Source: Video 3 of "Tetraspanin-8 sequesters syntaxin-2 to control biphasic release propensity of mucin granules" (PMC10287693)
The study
The authors use HT29-N2 cells, a human cancer-derived line that differentiates into mucin-secreting goblet-like cells, to ask what the plasma membrane protein tetraspanin-8 (gene TSPAN8) does in mucin secretion. They remove the gene by CRISPR/Cas9 and compare with wild-type cells.

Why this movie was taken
To follow mucin granules in living cells before and after the external agonist ATP (100 µM final). Left panel: wild type (WT). Right panel: TSPAN8 knockout (KO). Mucin-5AC is tagged with GFP at its own gene locus, so bright spots are mucin granules. Grey level is GFP intensity (scale at right). Spinning disk confocal; each frame is a top-view maximum projection of a z-stack. The printed clock (min:s) runs from -05:00 to 28:00, with ATP added at 0. The legend implies one stack every 20 s, which fits 100 frames; the methods say every 30 s after ATP. Scale bar 10 µm.

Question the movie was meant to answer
How do the number and brightness of mucin granules change over time before and after ATP, and do WT and KO cells differ?

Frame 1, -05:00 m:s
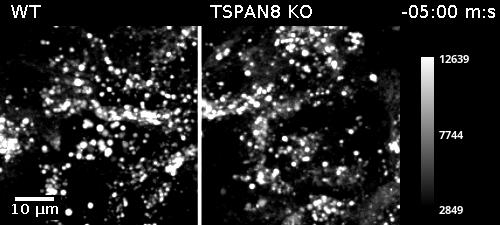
These goblet-like cells are at rest and loaded with mucin, five minutes before any external agonist. In mucin-secreting cells generally, MUC5AC is assembled in the ER and Golgi, then condensed with calcium in acidic granules. Extracellular ATP acts on purinergic receptors and raises cytosolic calcium, which drives SNARE-mediated fusion of granules with the plasma membrane; the mucin then hydrates and swells outside. Some granules also fuse at a slow baseline rate without agonist. TSPAN8 sits in the plasma membrane, and tetraspanins organise partner proteins there, so removing it could change how many granules reach, or are allowed to use, the fusion machinery. Adding ATP will test this.

Both genotypes hold many MUC5AC-GFP granules, most about 1 µm across, so the knockout cells can still make and package mucin. Granules stand singly in some areas and crowd into bands and clusters in others, probably along cell margins or in granule-rich cells. The dark gaps may be nuclei or cells with little MUC5AC. WT looks somewhat more evenly filled, but uneven expression between cells could explain that. The projection flattens depth, so docked granules cannot be told from deeper ones, and one frame cannot show baseline release.

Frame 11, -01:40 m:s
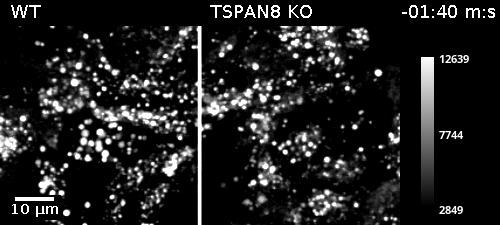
Both genotypes hold most of their mucin store through this unstimulated period. MUC5AC-GFP granules remain plentiful, and the same bands and clusters persist in WT and KO with no wave of loss. Any baseline fusion is therefore too slow to empty the cells visibly in just over three minutes, although single fusion events could be hidden among crowded, overlapping granules.

Within this stable store, the granules are not locked in place. In the KO, granules along the crowded band change neighbours and spread slightly, and those in the cluster below it rearrange over successive minutes, while the cluster itself stays. WT granules below the main band also reshuffle. Such short, undirected shifts probably reflect loose tethering in the cytoskeleton or slow cell movement, since the whole field also drifts slightly. The faint haze between KO granules dims a little, which could be bleaching or a focus change rather than secretion. So far, losing TSPAN8 causes no obvious resting discharge.

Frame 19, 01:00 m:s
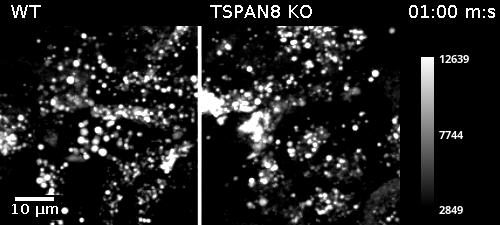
ATP has triggered mucin release within a minute, first visible at 00:40, after both stores stayed steady up to the addition. In the KO, the edge of the crowded band flares into a mass too bright for the grey scale to resolve. By 01:00, the neighbouring cluster has also merged into a smooth, saturated patch several micrometres wide. Synthesis cannot act this fast. Probably calcium-driven fusion opened many granules to the neutral medium, relieving acid quenching of GFP as the mucin decondensed. Fusion between granules (compound exocytosis) could help explain the patch size, but mucin arriving from outside the field could contribute at the edge.

WT responds just as promptly, but mostly as loss. Its upper cluster gives up distinct granules and keeps only haze, the band and large granules dim, and the brightest area of the field falls by about a quarter between 0 and 01:00. The granules above the band barely change, so a focus shift alone does not explain this. Small hazy patches also appear beside the large granules and below the band. A flare shows mucin that has dequenched and stayed; a loss may show mucin that has left. The brighter KO burst therefore fits TSPAN8 restraining release, but does not by itself show that more mucin was released.

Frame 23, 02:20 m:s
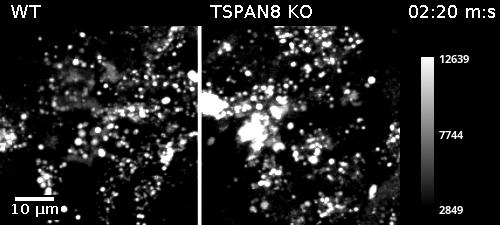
Release now continues as separate, unsynchronised events. One isolated KO granule shows the sequence most clearly: a small dim spot at 01:00, it is large and saturated at 01:20, then a faint oval from 01:40 onward. That fits one fusion: the pore opens, quenched GFP brightens as acid escapes and the mucin swells, then most of it disperses and a remnant stays. This supports the dequenching explanation given earlier.

WT releases with both brief and held flares. Patches among its large granules flare at 01:20 and fade by 01:40. By contrast, one granule above the band's far end grows from about 1.4 to 2 µm between 01:40 and 02:00 and stays saturated, as if it fused and held its gel, although two granules joining would look similar. The upper cluster has now lost about half its signal, and WT's brightest area is about 40% smaller than at ATP addition, so many WT granules have probably discharged without leaving a bright trace.

The KO's central patch behaves differently, enlarging until about 01:40 and then staying saturated. New bright sites join it at the band and, by 02:20, beside the dim rounded area at the lower edge. Repeated or compound fusion probably sustains it, but slow-clearing, trapped mucin gel would look the same.

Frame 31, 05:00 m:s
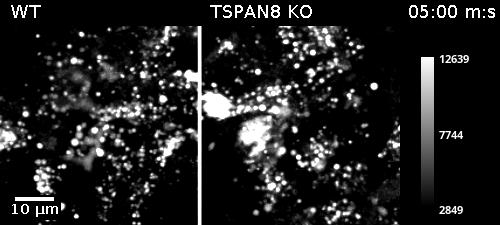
The ATP response is shifting from a burst to slower clearing of mucin, with a few late releases. The KO central patch holds its saturated area until about 04:20, then starts to shrink and become mottled, with dim haze and separate granules along its flank. Holding steady and then thinning fits a trapped mucin gel that slowly disperses, though a low rate of fusion could have sustained it. The mass at the edge stays saturated, so its loss cannot be judged.

Clearance varies by site: the release beside the dim rounded area stays bright until 04:20, then collapses to a faint remnant within one 20 s step, as if a swollen mucin plug detached or dispersed. The KO cluster right of the central patch blurs into a bright smear from about 02:40 to 04:20, then dims to haze with granules, probably another local release.

In WT, haze below the band strengthens again at 03:20, a second small release, and lingers in an angular shape, perhaps mucin confined between cells. The swollen granule beyond the band stays saturated. Many granules persist in both genotypes, probably because they are not release-ready or the calcium signal has declined.

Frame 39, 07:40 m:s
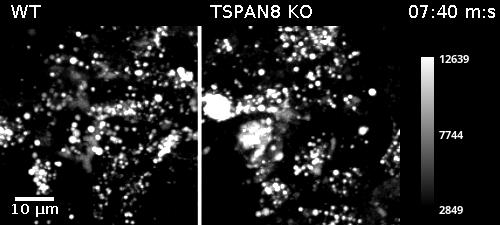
Mucin release has slowed to rare single events, while mucin released earlier clears slowly. In the KO, a sparsely filled area to the right of the central patch held only small granules at 06:00. By 06:20 one site there is a saturated spot about 2 µm wide, and it shrinks only slightly by 07:40. This probably reports a late fusion with dequenching, but its mucin stays in place, unlike the isolated granule that faded within 20 s, perhaps because the pore is narrow or the gel is held at the surface. Closer to the central patch, a bright granule turns into a faint, ring-like haze at 06:20–06:40 and is gone by 07:20, consistent with its contents dispersing after fusion.

The KO central patch keeps losing saturated area and shows more distinct spots, which favours dispersal over continued strong release. WT shows no clear new flare, and its angular haze persists, fading slightly. Both genotypes still hold many granules, so most of the store has not responded to ATP.

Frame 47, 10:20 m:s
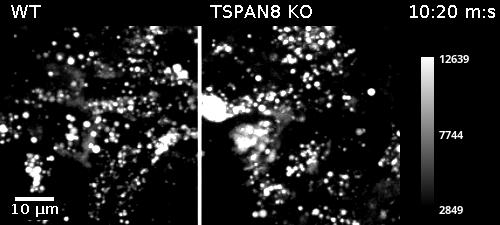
Both genotypes have largely stopped releasing mucin and are now mainly clearing what they released earlier, with no clear new flare in either. In the KO, the late release site to the right of the central patch shrinks gradually, keeps a bright core until about 09:40, then is a faint spot by 10:20. Its content therefore takes about four minutes to leave, against 20 s for the earlier isolated granule, which fits a slowly loosening gel or a narrow pore. A bright granule above it keeps its apparent size throughout, so bleaching is unlikely to explain that loss.

WT shows the same slow mode. The granule beyond the band that swelled at 02:00 stays saturated until about 08:20, then loses its core by 09:20 and is a faint hazy patch by 10:00. It thus held its mucin for over six minutes before letting it go within two, so delayed clearing does not depend on losing TSPAN8.

The KO central patch becomes dimmer and more mottled, again favouring dispersal. WT's angular haze thins but keeps its outline, as expected if mucin is confined between cells. The remaining WT granules still move: a loose arc beside the haze flattens into a row, and the lower cluster packs closer together, probably through cytoskeletal or cell movement. Losses at the left edges cannot be read as secretion because the fields drift that way.

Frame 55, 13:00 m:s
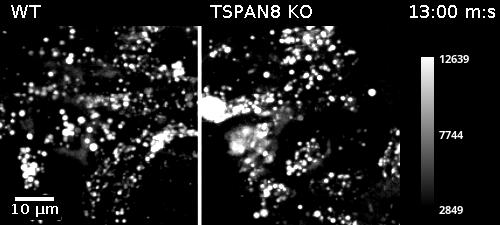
Both genotypes are still mainly clearing mucin they have already released, with no sustained new flare in either. In the KO, the late release site right of the central patch, already a faint spot at 10:20, is gone by 11:20, so its mucin took about five minutes to disappear. The isolated bright granule above it stays bright, which again argues against bleaching.

The KO central patch loses more saturated area and becomes cloudy, with separate granules along its lower flank. In the neighbouring cluster, haze thins to leave distinct granules around a dark centre. That site therefore kept part of its store after its earlier release, although granules moving in could also contribute.

WT's angular haze clears unevenly: the arm running up between the large granules fades more than the lower arm, perhaps because mucin escapes less easily there. The large granules beside it remain, showing that release nearby did not empty their store. Granules in both genotypes still shift slightly, without visible mass refilling or depletion.

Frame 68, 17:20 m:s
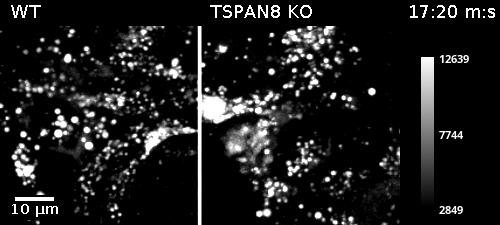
Both genotypes remain in the slow aftermath of ATP: mucin already released keeps leaving, and neither shows a new sustained flare. The KO central patch loses its broad saturated core by about 16:00 and settles into mottled grey, with only granule-sized bright spots at 17:20, so even this largest release is dispersing, more than 16 minutes after it began. The saturated mass at the KO edge also becomes slightly smaller and less rounded, hinting that it is clearing too.

WT's angular haze thins further but keeps its outline, supporting confinement of residual mucin. The large granules beside it stay bright and round while shifting position, so they remain unfused. WT's lower cluster loosens into an open group, and granules beside the dark rounded area align more sharply along its margin, probably as cells change shape.

The KO clusters right of the central patch look sparser and dimmer, without a preceding flare. Movement, focus change or bleaching could explain this as well as slow release. The isolated KO granule stays saturated, which limits but cannot exclude bleaching.

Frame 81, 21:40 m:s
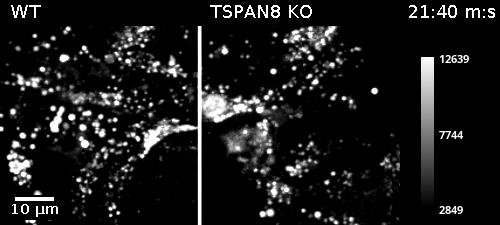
The system is still mainly clearing released mucin, but WT shows one probable late release. Near the upper granules, a bright, round body about 2.5 µm wide appears at 18:20, where only a small granule was visible at 18:00. It is brightest in that first view, then slowly fades through 21:40 without spreading. A granule that fused, dequenched, swelled and kept its gel in place would look like this.

WT's angular haze is now almost gone. In the KO, the edge mass drops below saturation from about 20:20, leaving a mottled, rounded body, while the central patch fades further. KO granules dim at the same time without flares, whereas WT granules keep their number and brightness. The edge mass falls faster than the granules around it, so it is probably clearing, but part of its drop belongs to this shared KO dimming, for which bleaching or focus change remains as plausible as secretion.

WT's large granules gather into a touching column. Its beaded outline and lack of a flare favour clustering, probably by cytoskeletal transport, but saturation hides whether any granules fused together.

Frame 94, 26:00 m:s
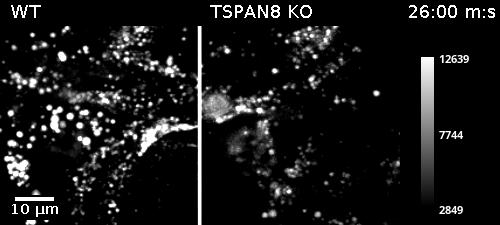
Both genotypes are still only clearing mucin, with no new sustained flare. In the KO, the central patch thins and opens into two faint remnants separated by a dark gap, while a few granules on its flank persist. The edge mass fades gradually to an even grey but keeps its rounded outline. In the side view of the same experiment (Supplementary Video 2), a mass with the same time course lies at mid-height within the cell layer. This fits swollen gel held between or inside cells, perhaps in a lumen, rather than lying on top. The bright granules lined up beneath it remain distinct and are probably unreleased.

KO granules away from these sites also dim together without flaring: distinct ones fall by about a third since 21:40, and even the isolated bright granule looks smaller. WT granules stay steady. The side view shows the whole KO layer dimming without sinking out of the imaged depth. Such a shared decline favours a change in imaging light or GFP brightness over granule-by-granule secretion, and it makes that isolated granule a weaker control than earlier notes assumed.

In WT, the late round body has faded to a trace, consistent with dispersal. The column of large granules splits by 23:00 and then touches again, supporting reversible clustering rather than fusion. WT still holds many bright granules.

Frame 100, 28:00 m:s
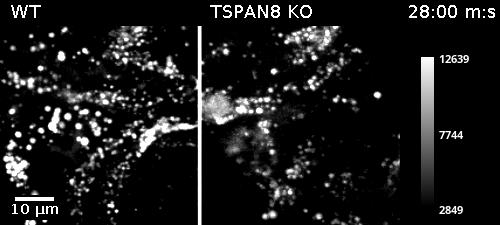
Neither genotype shows a new release flare in the final two minutes, but the KO granules become brighter together. Those in the upper band, the lower clusters and along the edge mass all sharpen, the isolated granule regains size, and the edge mass and central remnants also lift slightly. New MUC5AC could not be made and packaged this fast, and fusion would give local flares that disperse. The side view of the same experiment (Supplementary Video 2) shows the KO layer staying at the same depth while even the cell-free space above it brightens, and WT does not change. A change in imaging light or background is therefore likelier than a focus shift, though a shared rise in granule pH could also brighten GFP. The late KO dimming was at least partly reversible, so bleaching or secretion cannot fully explain it.

In WT, some large granules touch again in a column yet remain beaded, consistent with repeated clustering without fusion, and the angular haze persists faintly.

Overall, ATP released only part of each store. The KO burst was locally brighter, consistent with TSPAN8 restraining release, but WT also lost many granules early, and one field per genotype cannot establish the difference.

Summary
These goblet-like cells store condensed MUC5AC in granules and release it when ATP, probably through purinergic receptors and calcium, drives granule fusion with the plasma membrane. From -05:00 to 0, WT and KO held large stores without visible mass discharge. Release became visible at 00:40. By 01:00 the KO had saturated masses at its edge and in a neighbouring cluster. WT instead formed fainter hazy patches and lost granules: its upper cluster halved in signal and its brightest area fell by about 40% by 02:20. A single KO granule flared at 01:20 and was a faint oval by 01:40, as expected if GFP lost acid quenching while mucin swelled and dispersed. Separate releases continued for several minutes, including a WT granule that swelled at 02:00 and stayed bright until about 08:20, a late KO event at 06:20 and a probable WT event at 18:20. Afterwards, clearance dominated: WT's angular haze thinned, the KO central patch lost its broad saturated core by about 16:00, and the KO edge mass fell below saturation from about 20:20. Many granules remained in both genotypes at 28:00, so ATP released only part of each store.

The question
The movie answers partly. Before ATP, the number of distinct granules changed little (WT about 260 to 254, KO about 241 to 236), as did their brightness. After ATP, WT fell quickly to about 220 by 02:20 and then stayed near 220–240 to the end. The KO kept its count at first while its total brightness rose, then declined slowly to about 194 by 20:00. The further KO fall to about 119 at 26:00 and rise to 146 at 28:00 involved the whole field. In the side view (Supplementary Video 2) it involved the full depth of the cell layer without a shift in depth, and the final rise also affected cell-free space, so it is probably largely an imaging change. In an unstimulated field of the same cell type (Supplementary Video 1), granule number does not fall over 33 min. The brighter KO burst fits TSPAN8 restraining release, but a bright patch shows mucin that has dequenched and stayed, whereas WT's early loss may be mucin that left. There is one field per genotype, granules overlap, the brightest sites saturate and the fields drift, so total granule loss cannot be compared reliably.

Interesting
1. Released mucin cleared at very different speeds: about 20 s for one KO granule, five minutes for another, about eight for a WT granule that kept its bright core for over six, and over 16 minutes for the KO central patch. Pore size, gel trapping or repeated fusion could explain this. The difference is clear and is not confined to the KO; the cause is uncertain. Test with an extracellular dye, a pH-sensitive mucin tag and flow over the cells.

2. The largest KO releases were concentrated in patches several micrometres wide, while nearby granules persisted. A mass with the same time course as the edge mass lies at mid-height inside the cell layer in the side view. This might reflect compound exocytosis, or mucin trapped in a lumen or between cells. Confidence is moderate for the pattern and low for the mechanism. Test with membrane and calcium markers, plus electron microscopy of cells fixed at 01:00.

3. WT granules beside a dark rounded area became packed along a sharp, curved margin from about 10:00 and stayed so at 28:00. A cell or fluid-filled space may have swollen after ATP. The alignment is clear; its link to ATP is a guess. Test with a membrane dye, a no-ATP control and chloride-channel block.

